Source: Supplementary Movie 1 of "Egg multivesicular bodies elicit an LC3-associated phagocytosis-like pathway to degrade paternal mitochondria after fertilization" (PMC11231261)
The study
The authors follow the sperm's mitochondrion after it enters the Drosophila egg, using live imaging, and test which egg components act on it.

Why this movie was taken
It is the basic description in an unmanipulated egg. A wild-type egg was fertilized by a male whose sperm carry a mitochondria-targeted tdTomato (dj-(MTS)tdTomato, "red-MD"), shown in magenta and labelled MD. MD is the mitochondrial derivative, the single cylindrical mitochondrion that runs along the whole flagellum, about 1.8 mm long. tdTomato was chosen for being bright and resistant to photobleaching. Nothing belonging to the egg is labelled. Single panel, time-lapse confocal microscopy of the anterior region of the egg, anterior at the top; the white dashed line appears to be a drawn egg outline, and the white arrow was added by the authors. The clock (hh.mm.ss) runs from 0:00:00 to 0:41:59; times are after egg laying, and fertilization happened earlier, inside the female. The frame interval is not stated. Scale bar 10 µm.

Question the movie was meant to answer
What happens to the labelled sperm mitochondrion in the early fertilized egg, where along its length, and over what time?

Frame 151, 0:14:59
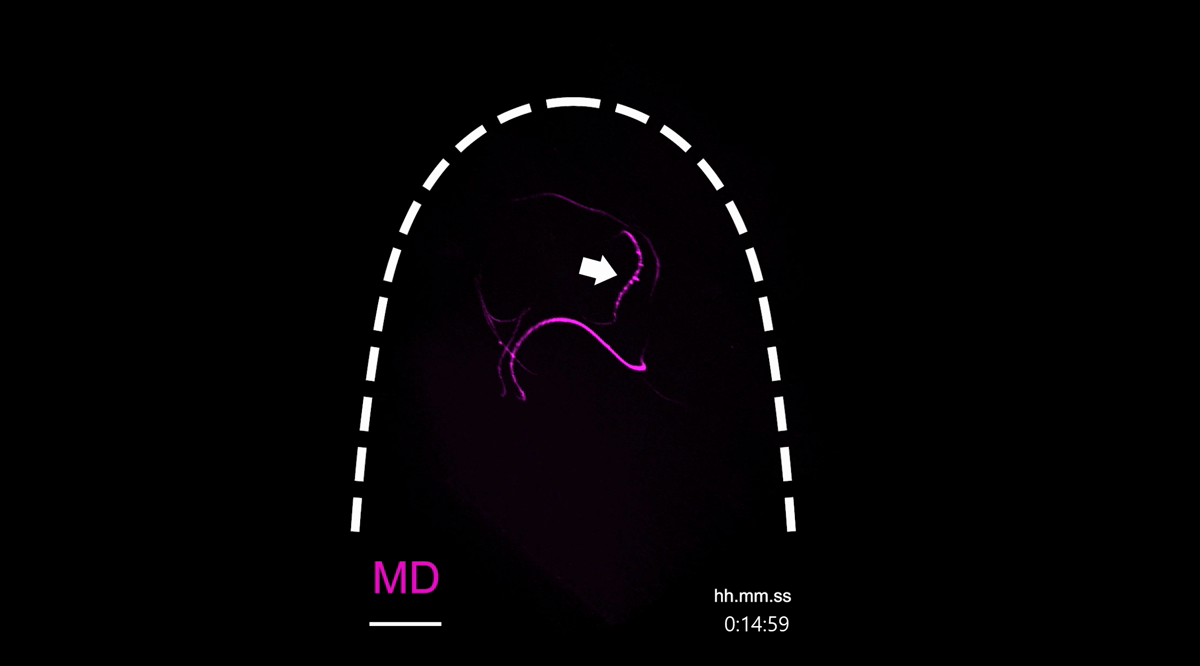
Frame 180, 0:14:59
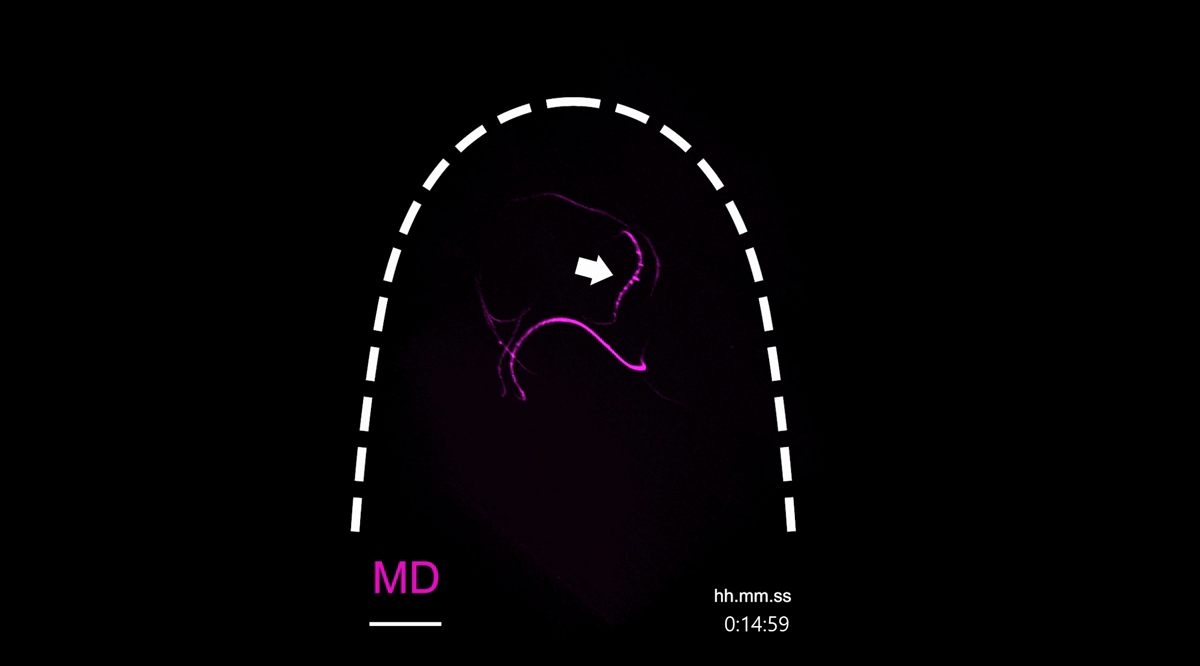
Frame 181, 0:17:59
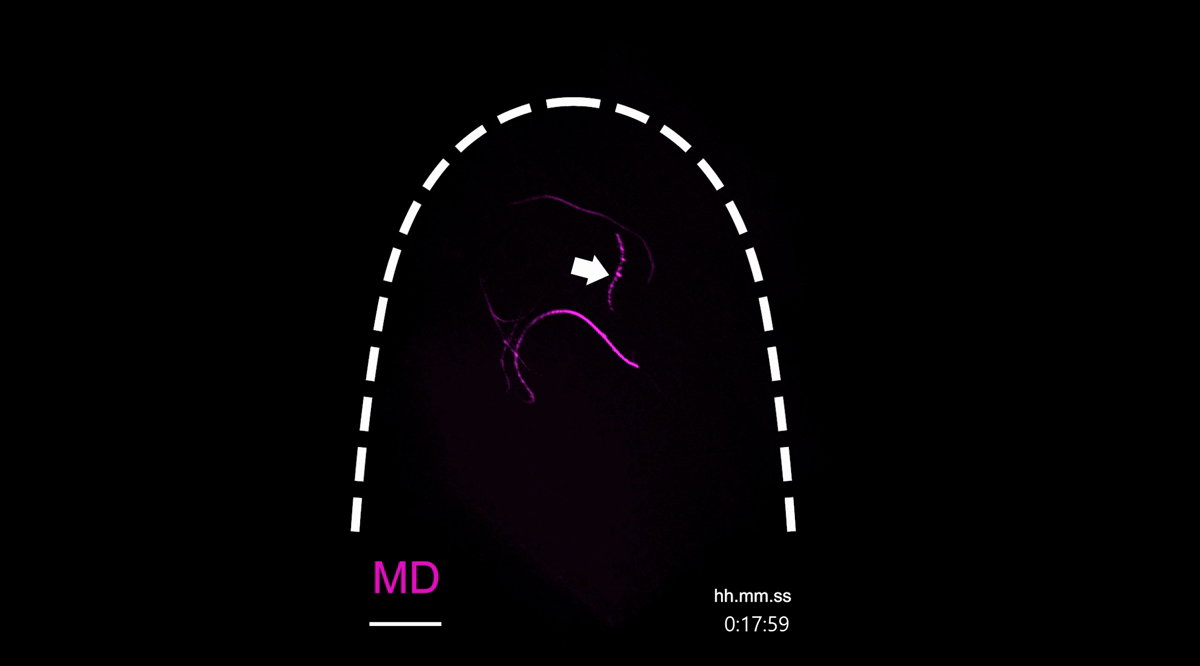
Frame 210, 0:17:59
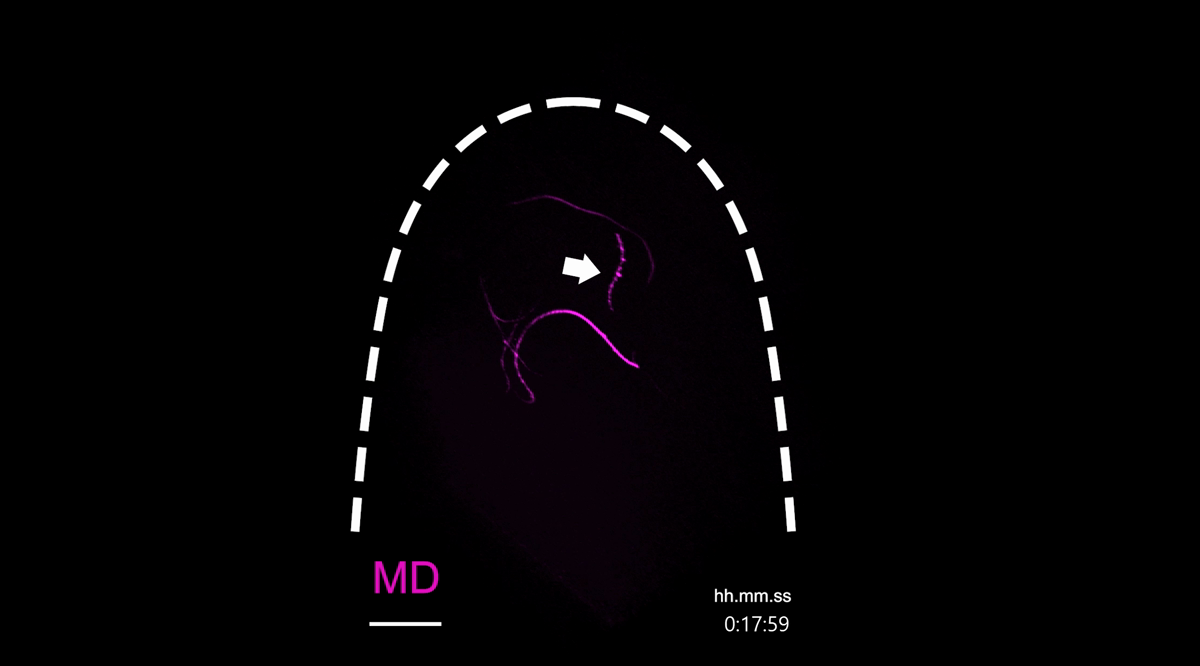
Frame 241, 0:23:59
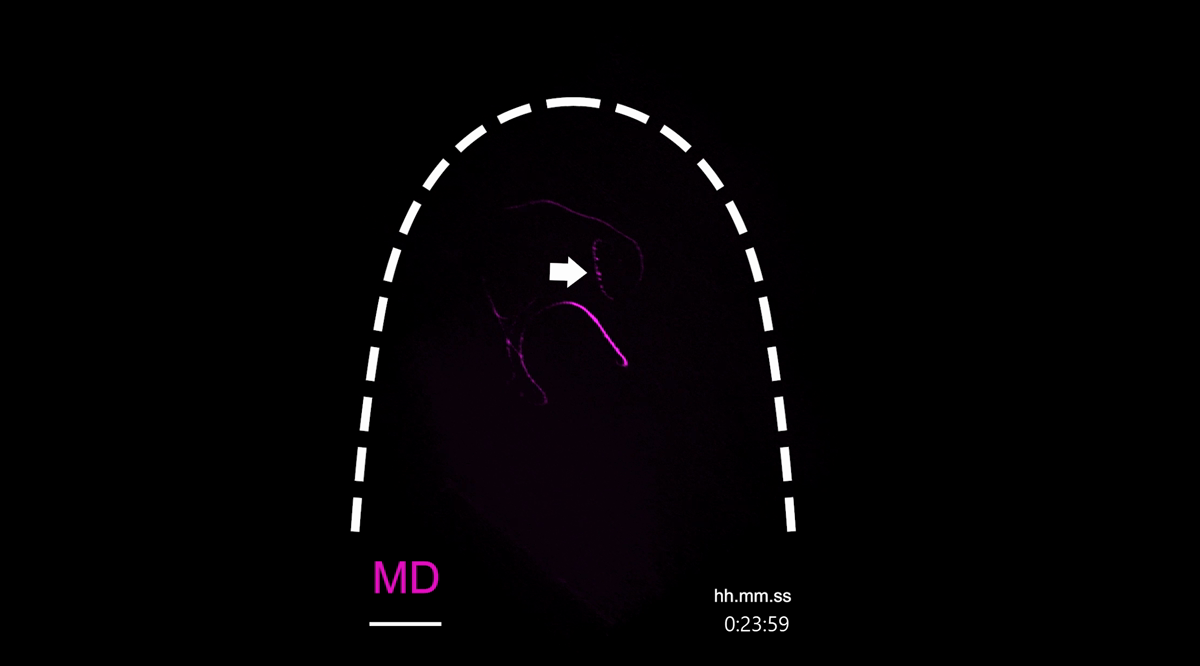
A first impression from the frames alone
MD material bulges from one side of the tail and outlasts the strand beneath it. Seen: at 0:14:59 two knots of matrix tdTomato project sideways from the same side of the strand. They keep about the same spacing through 0:17:59, 0:20:59 and 0:23:59 while the strand between them thins and gaps open. Pinching along the tail should leave knots on its midline. Inference: MD content may be squeezed or pulled into lateral compartments held against the flagellum, perhaps egg vesicles. The shared side could arise because the MD lies to one side of the axoneme and can bulge only away from it. Neither egg membranes nor the axoneme is labelled, and release of a bud is never seen.

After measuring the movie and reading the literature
Sperm mitochondrion sheds buds while breaking down
In one fertilized fly egg, two lumps of sperm-mitochondrion material sit slightly to one side of the fading sperm tail and stay brighter than the strand between them; the authors already describe pieces budding off here, and their own figure shows buds on both sides.

A fly sperm brings into the egg one very long mitochondrion, the MD, lying beside the axoneme. Egg vesicles coat the tail, fuse into a sheath and destroy the MD. The reader saw two knots near the authors' arrow that bulge from one side and outlast the strand, and suggested MD material is pushed into side compartments, away from the axoneme.

What cannot be tested comes first. Neither membrane nor axoneme is labelled, images are three minutes apart, and neither knot is seen to detach. Enclosure and orientation must be judged from other experiments.

What is seen: the same two knots can be followed from 15 to 27 min, 2.1-2.4 µm apart. In 3 of 4 images from 15 to 24 min both centres lie to the right of the local strand, by 0.09-0.24 µm; at 15 min one knot is swollen on both edges. These are one- to two-pixel shifts. A second fit gave knot 2 offsets close to its error at 21 and 24 min. Of 21 measurements of other beads, one lies clearly right and six left, some through baseline pull. Many small beads share a similar elongation in the image, so part of the sideways shape may be imaging stretch. The knots' brightness relative to the strand between rises from about twofold at 15 min to about fourfold at 21 and 24 min, and by 27 min signal between them reaches background. But beads in line with the strand fade about as slowly as the knots, so longer survival is not special to the side position.

The first half of the interpretation fits, and is the authors' own. Their legend asks viewers to note MD pieces that bud off at the arrow. The text describes Rubicon vesicles 1-1.5 µm wide that bud from the flagellum, stay beside it and contain MD pieces, shown in Fig. 3 and Movie 3. That these two knots are such buds is a strong inference, although they are smaller.

The second half is not supported. Two knots share a side half the time by chance, and Fig. 3b shows separate buds on both sides of one flagellum. MD and axoneme do occupy different compartments of the sheath, so a local rule hidden by twisting remains conceivable, but untested.

None of the 5 other movies opened repeats the live pair, mostly because the format or resolution does not allow it. What remains beyond the paper is the position and timing of two buds in one egg. The finding is in the source paper and of low interest.

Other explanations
1) Beading on the midline, with the offset from pixel-level error: for, most of the 21 other bead measurements lie within 0.1 µm of the strand, in-line beads persist similarly, and a check gives small offsets for knot 2; against, 7 of 8 knot measurements lie right in checks. About 15% for the two knots, likely for the smaller beads.
2) Stretch in a fixed image direction (motion in a z-stack, resampling): for, many small beads on the loop are elongated at 10-60 degrees in the image, and the knots keep about 20-40 degrees from 18 to 27 min while the strand turns; against, it does not explain a centre offset in just these two. Probably contributes; about 10% as whole cause. Line-scan distortion is unlikely if the paper's spinning disc was used (inferred for Movie 1).
3) Crossing strand or loose fleck: against, the pair moves with the loop for 12 min at near-constant spacing. Under 5%.
4) Bleaching, focus: cannot easily spare knots over strand 1-2 µm away, though local tilt in depth is not excluded. Under 5%.

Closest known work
PMC11231261 (opened; source): same movie and same event, budding of MD pieces held near the flagellum. What is left as new is only the timing and position of two buds in one egg. PMC10990420 (opened): cites Politi et al. 2014 (Dev Cell) for MVB-like vesicles around paternal mitochondria; different experiment, no live buds. Politi 2014 itself was not found and not read. PMC7616637 and PMC11542923 (abstracts only): piecemeal removal of mitochondrial inner membrane and chloroplast buds; different organelles and machinery.

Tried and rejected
A stiff global midline gave alternating offsets from poor fit; replaced by local fits. The arrow mask cut into knot 2 at 15 min; corrected in checks. The 27 min offsets are unusable (drawn arrow in a check, ill-conditioned fit). A check stopped after 21 min; 24 min was done in a check with a straight rather than curved local fit. Searching Movies 2, 9 and 10 was limited by resolution; absence there is not evidence.

